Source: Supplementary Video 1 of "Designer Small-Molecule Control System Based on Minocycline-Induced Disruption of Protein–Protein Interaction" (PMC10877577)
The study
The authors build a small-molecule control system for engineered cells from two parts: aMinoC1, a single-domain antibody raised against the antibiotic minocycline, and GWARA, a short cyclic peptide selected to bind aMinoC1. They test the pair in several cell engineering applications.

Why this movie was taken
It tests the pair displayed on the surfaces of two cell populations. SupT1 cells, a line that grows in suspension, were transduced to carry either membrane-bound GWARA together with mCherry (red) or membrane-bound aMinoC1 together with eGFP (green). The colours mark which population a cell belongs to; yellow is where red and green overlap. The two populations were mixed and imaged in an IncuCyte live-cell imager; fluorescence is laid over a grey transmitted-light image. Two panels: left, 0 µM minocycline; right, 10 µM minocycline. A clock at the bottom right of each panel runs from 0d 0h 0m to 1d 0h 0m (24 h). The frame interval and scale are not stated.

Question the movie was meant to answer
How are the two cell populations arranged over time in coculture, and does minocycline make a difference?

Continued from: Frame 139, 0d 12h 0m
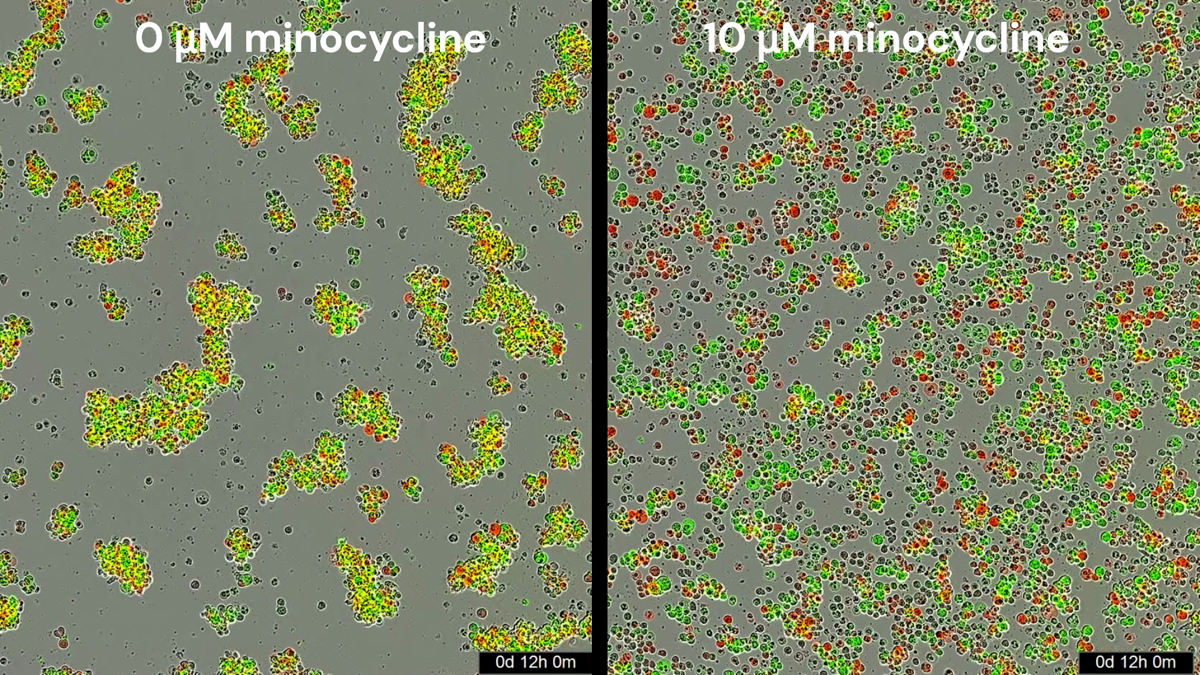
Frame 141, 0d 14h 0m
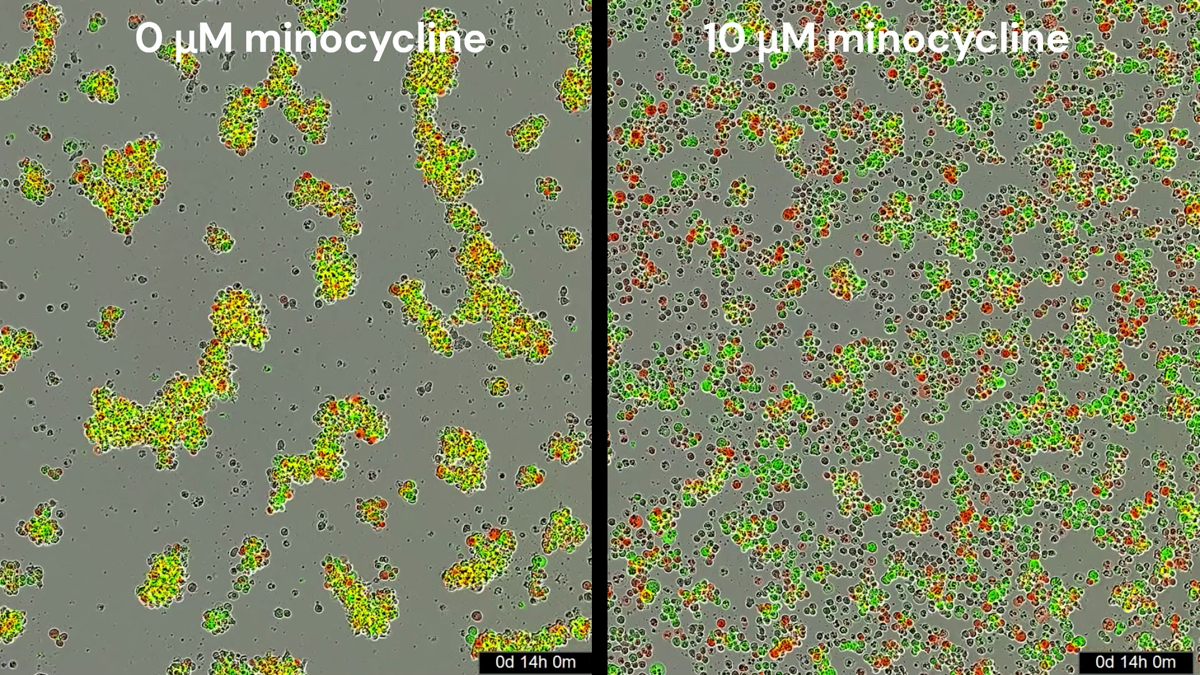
Without minocycline, the aggregates are both linking into longer chains and folding up. Near the middle, two mixed clumps have joined into one S-shaped mass. Toward the upper right, the gap between two large clumps has closed, leaving a nearly continuous column. Elsewhere reshaping has caught up: the curved clump right of centre has closed into a compact mass, and the branched one in the upper left has drawn in most of its arms. Folding brings free GWARA and aMinoC1 on opposite arms together, so new bonds could lock the tighter shape. The separate column that had loosened by 12 h is dense again but still a long, slanting rod, so its cells regained contacts without rounding up. The long clump's neck still holds, four hours after the small group docked there.

With 10 µM minocycline, cells gather into broader loose patches with clearer gaps. This slow coarsening could reflect weak residual binding, ordinary SupT1 clumping or division, but without comparable dense masses the block still largely holds.

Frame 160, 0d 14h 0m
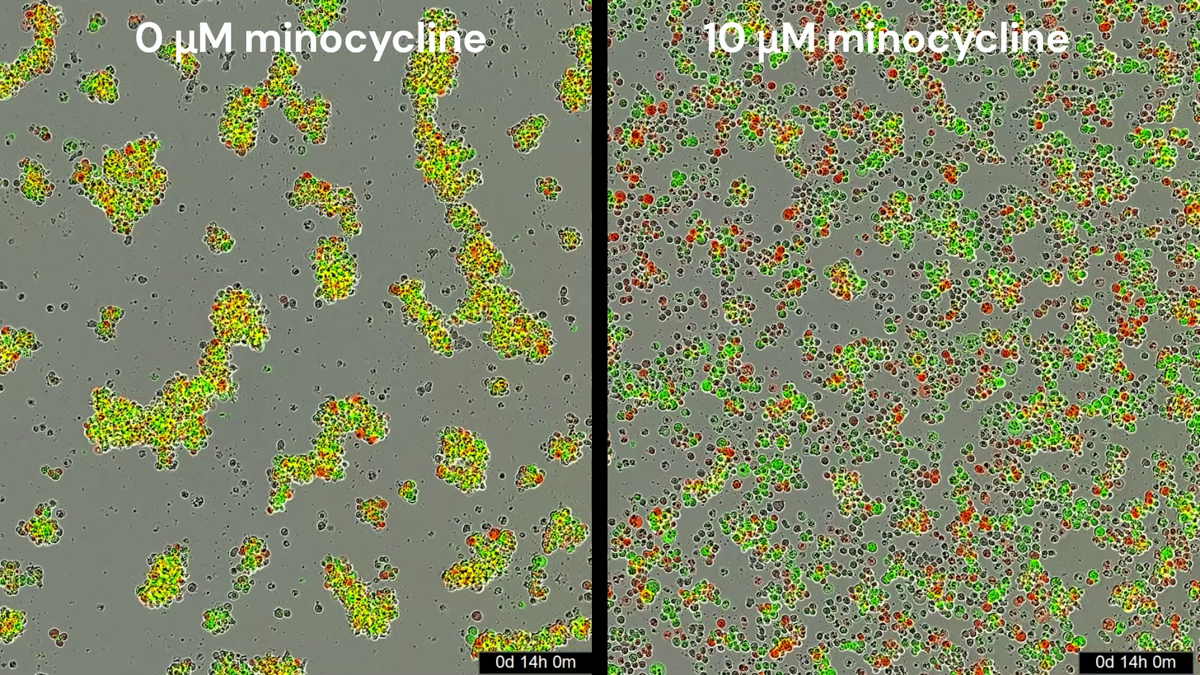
Neither culture has moved on: the clock still reads 14 h and every cell and clump holds its place, so this is the same time point and adds nothing about how long the bonds or the block last.

The held view does show that mixing inside the clumps is uneven at their edges. Without minocycline, small patches of bright mCherry cells sit at the upper end of the S-shaped mass and on the rim of a clump toward the lower right, while the interiors remain finely mixed. Cells at a free end have fewer neighbours, so a patch with too few aMinoC1 partners may be left at the edge, or these cells may simply have joined late.

The cells lying alone on the bare floor are nearly all dim in both reporters, but they are not simply left-overs. Isolated dim cells number about 50, up from about 20 at 2 h, whereas bright singles have nearly vanished. Some are shrunken or broken up, with small particles around them. Damaged or dying cells that have lost their reporter, and perhaps their grip, probably explain many of these; low receptor levels could explain only those present from early on.

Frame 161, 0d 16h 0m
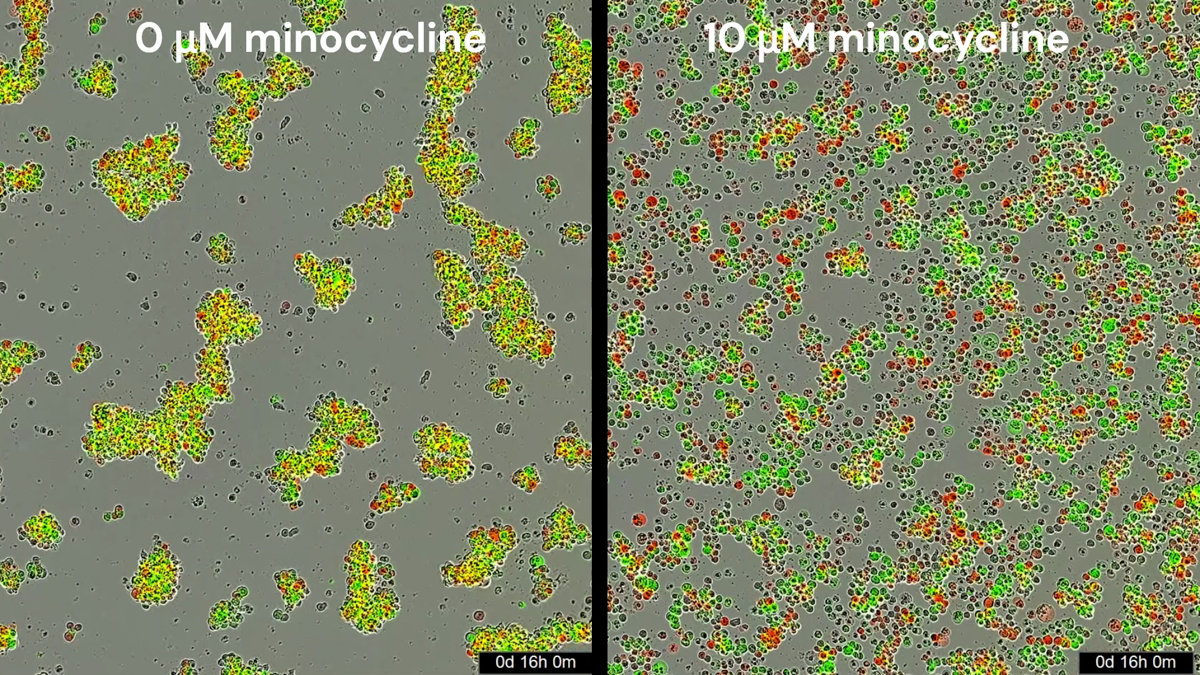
Without minocycline, the aggregates are reshaping more than growing, and whole arms swing as units. Near the upper middle, the right lobe of a bent clump appears to have swung upward while staying attached at its narrow junction. The S-shaped mass has closed much of its upper hook, with bright mCherry cells still on the rim, so the unevenness at that edge lasts. Such joints probably act as hinges: enough GWARA-aMinoC1 bonds hold while cells there change partners. The long clump's neck also still holds.

An elongated clump has turned upright and now abuts the large column beside it. Near the centre, by contrast, a loose curved clump has shifted away from its oval neighbour, which now bears a stubby arm. Part of the curved clump may have been left behind, or the oval may have reshaped itself; the two-hour gap hides which.

With 10 µM minocycline, gaps widen slightly and a tight mixed cluster persists, but most cells remain in loose patches, so the block largely holds.

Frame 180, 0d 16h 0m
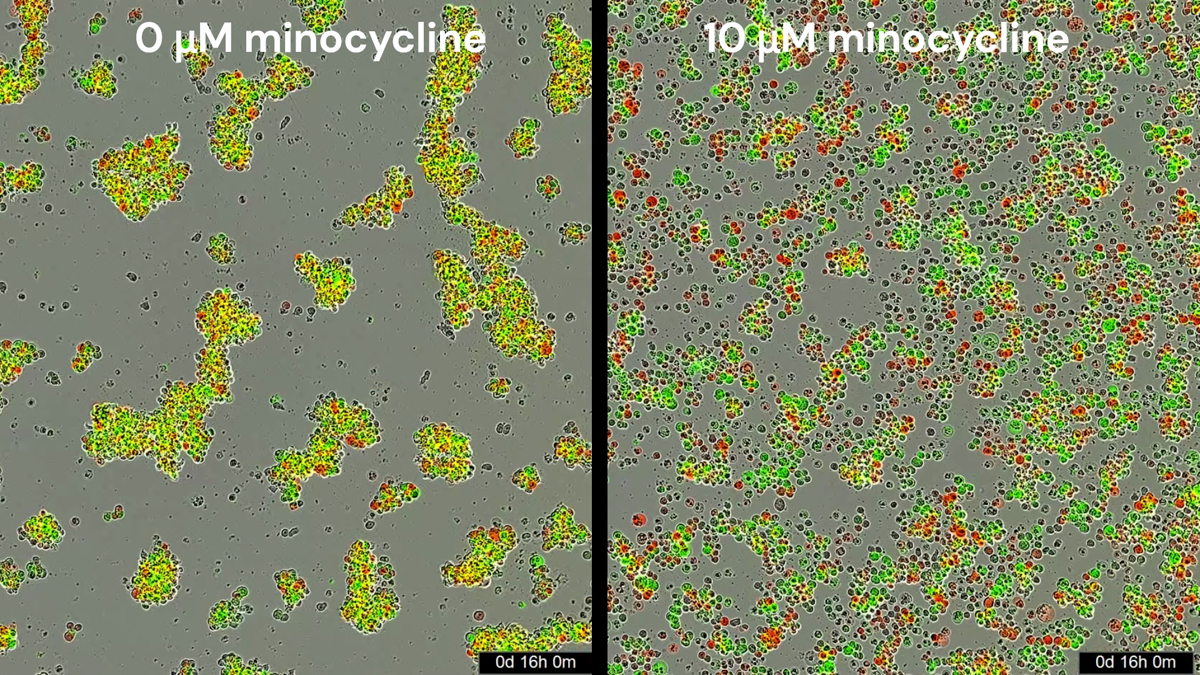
Neither culture has moved on: the clock still reads 16 h and every cell and clump holds its place, so this is the same time point and does not test whether the hinge-like joints or the block last.

The held view does help separate two kinds of grouping under 10 µM minocycline. In most patches, the cells lie loosely side by side with their rounded outlines distinct, as neighbours with little adhesion would. A few compact clusters, such as the one left of centre in that culture and another below it, contain both mCherry and eGFP cells with overlapping signal, so their cells are probably piled up like those in the untreated clumps. That mixed, stacked arrangement fits residual GWARA-aMinoC1 binding better than simple crowding. Perhaps these cells carry many receptors, so that a small unblocked fraction is enough to hold them, although ordinary SupT1 clumping could also trap both populations together.

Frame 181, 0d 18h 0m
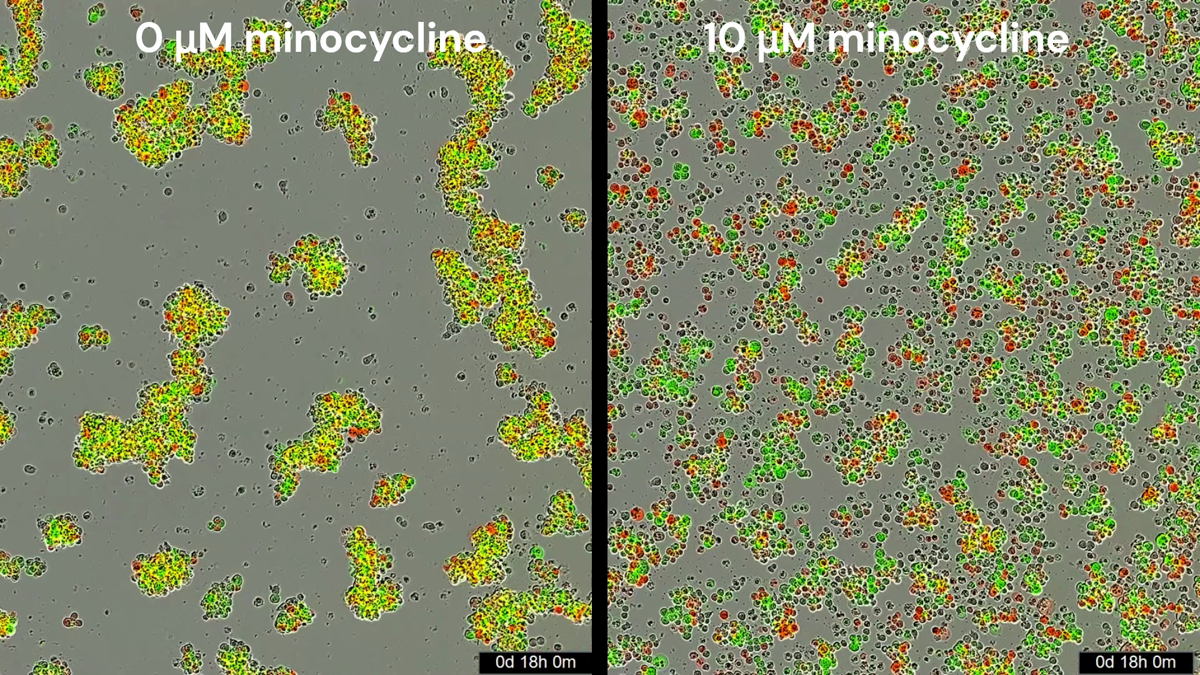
Without minocycline, the aggregates are again growing by clump-to-clump docking after the slower growth at 16 h, so their outer cells probably still display free GWARA and aMinoC1. In the upper left, the large mass has met the bent clump beside it. A compact clump right of centre has joined the mass at the right edge, and near the centre the stubby arm has folded back against the oval. The small group now hanging from the oval by a narrow joint is probably the one that had lain alone to its left. Proximity still does not guarantee capture, as the loose curved clump has turned and moved farther away.

The long clump's neck has thinned to a few cells as its upper lobe rounds, but it holds even though the whole clump has shifted.

With 10 µM minocycline, patches rearrange without building comparable masses. The tight cluster left of centre now looks looser, so any residual binding there is probably weak.

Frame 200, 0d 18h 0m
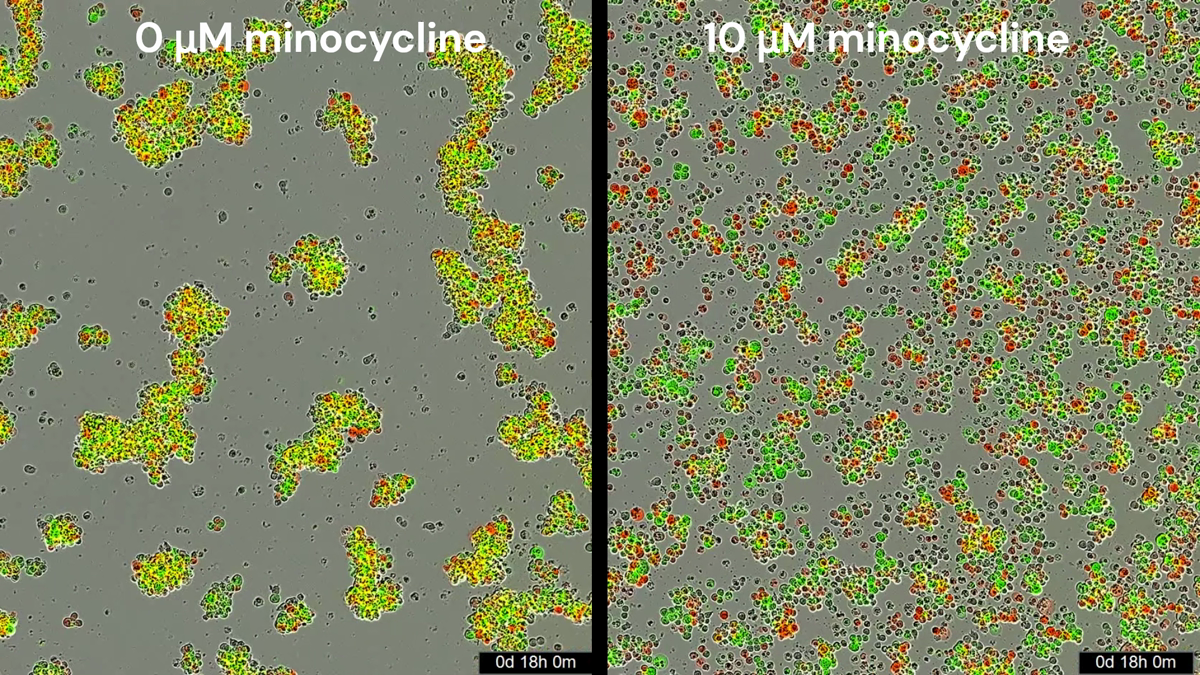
Neither culture has moved on: the clock still reads 18 h and every cell and clump holds its place, so this is the same time point and says nothing new about how long the thinned neck or the block lasts.

The held view does bear on another source of like-with-like grouping under 10 µM minocycline. In the upper left of that culture, four similarly bright eGFP cells sit together in a tight clover, apart from larger patches. They are most likely the offspring of the two eGFP cells that lay there as a pair through 8 h: one cell of the pair was still large at 10 h beside smaller new neighbours, and by 12 h there were four smaller cells. Each cell dividing once explains this better than a chance meeting. GWARA-aMinoC1 bonds should not join eGFP cells to each other, so daughters seem to stay side by side simply because little disturbs them. Some other single-population patches may be small families too, although those have not been followed.

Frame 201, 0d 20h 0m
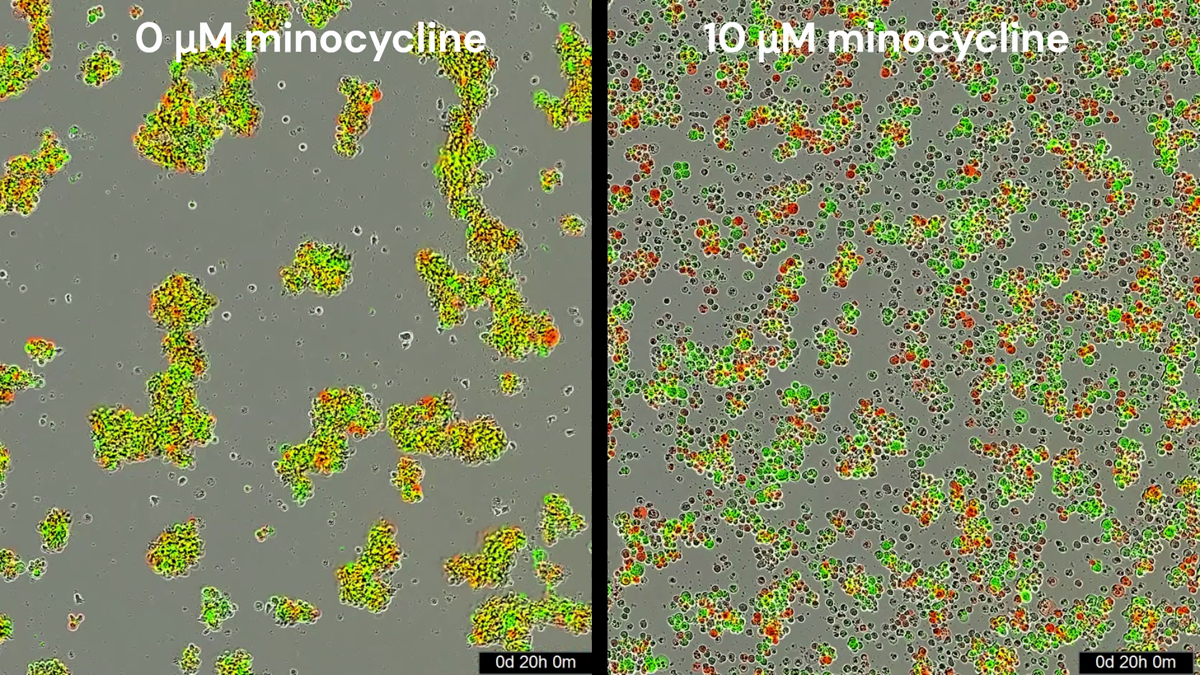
Without minocycline, the aggregates are moving and reshaping as joined units. The pair that linked at the right edge by 18 h has travelled inward together, so its new junction can withstand movement of the whole mass. It now lies beside the S-shaped mass, separated by only a sliver of bare floor. Nearby clumps moved much less, so cell crawling or a local disturbance is likelier than a general current.

In the upper left, docked arms now surround a small opening. Beside the right-hand column, the side lobe has splayed away at its lower end but remains joined by a bridge higher up, as expected if contacts break and re-form. The long clump's neck still holds. Less overlapping signal in this culture probably reflects a focus shift, not unbinding.

With 10 µM minocycline, loose patches rearrange without building comparable masses. The eGFP clover persists, so daughter cells with little adhesion can stay together when undisturbed.

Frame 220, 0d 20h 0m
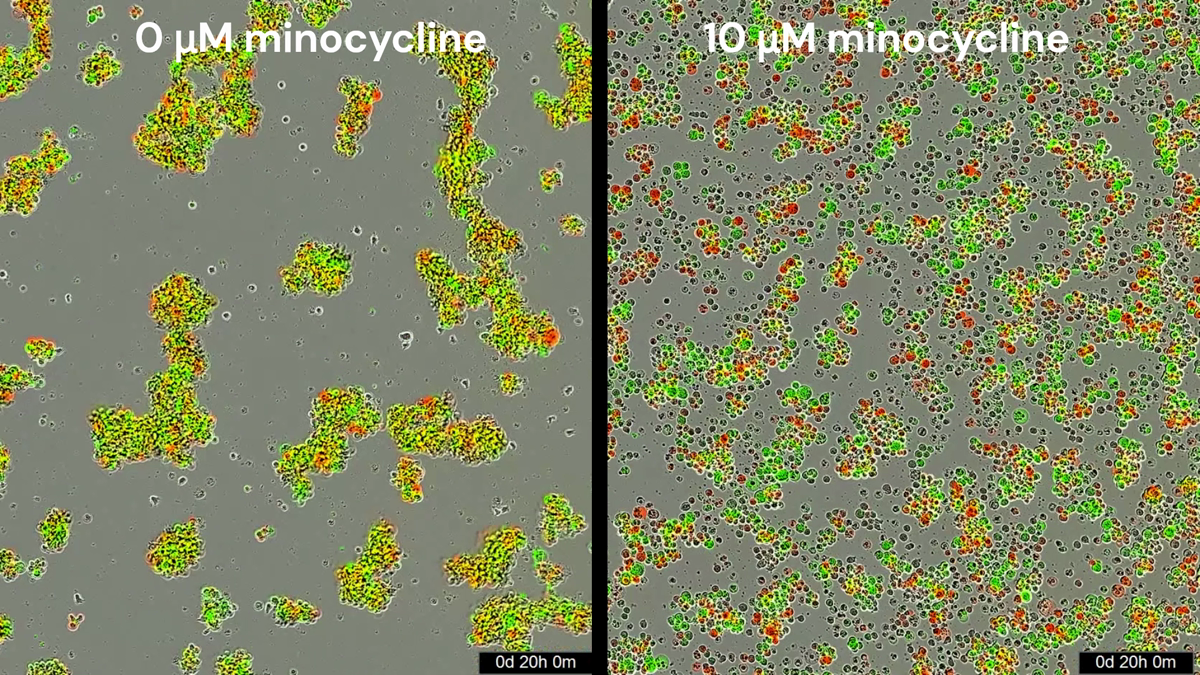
Neither culture has moved on: the clock still reads 20 h and every cell and clump holds its place, so this is the same time point and does not test the linked masses or the block further.

The held view does bear on the cells that are dim in both reporters. Under 10 µM minocycline many such cells lie singly between the patches, whereas without the drug few cells of any brightness remain single. Many of the dim singles look pale and mottled, with dark internal bodies, unlike the even cells of the first frame. Loss of reporter and adhesion in damaged cells may therefore leave them alone, as well as low receptor levels. Without the drug, similar cells could be hidden inside the clumps, and the treated culture is more crowded, so the comparison is rough.

Under the drug, brighter cells are commoner in patches than among singles. Weak residual GWARA-aMinoC1 binding between receptor-rich cells could cause this, but stacked cells also look brighter, and some bright mCherry cells still stand apart.

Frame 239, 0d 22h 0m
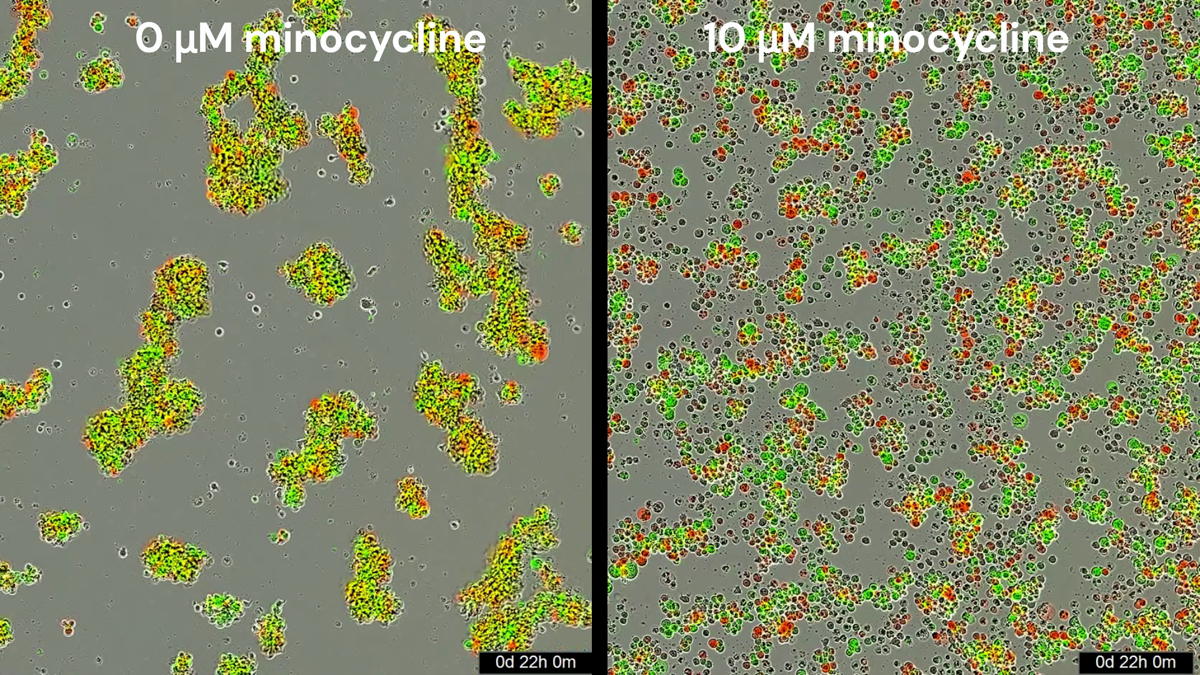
Without minocycline, the aggregates are turning and joining as coherent bodies, so their internal bonds carry motion better than nearness creates new bonds. The pair that had travelled inward has swung from lying flat to nearly upright with its own junction intact, but the sliver separating it from the S-shaped mass has widened. Their facing edges may never have touched, or may have lacked matching free GWARA and aMinoC1.

Toward the lower right, several neighbouring clumps have linked into one mass around a gap. In the upper left, the docked arms now form a clear ring, and the whole mass has shifted without breaking. Closing that hole would need many cells to change partners, so it may persist a while. The long clump's neck survives the tilting of its lower half.

With 10 µM minocycline, patches and strings regroup without comparable masses, so the block holds at 22 h. The eGFP clover still has all four cells, now shifted into a tighter heap, so these siblings or near neighbours have stayed together for about ten hours.

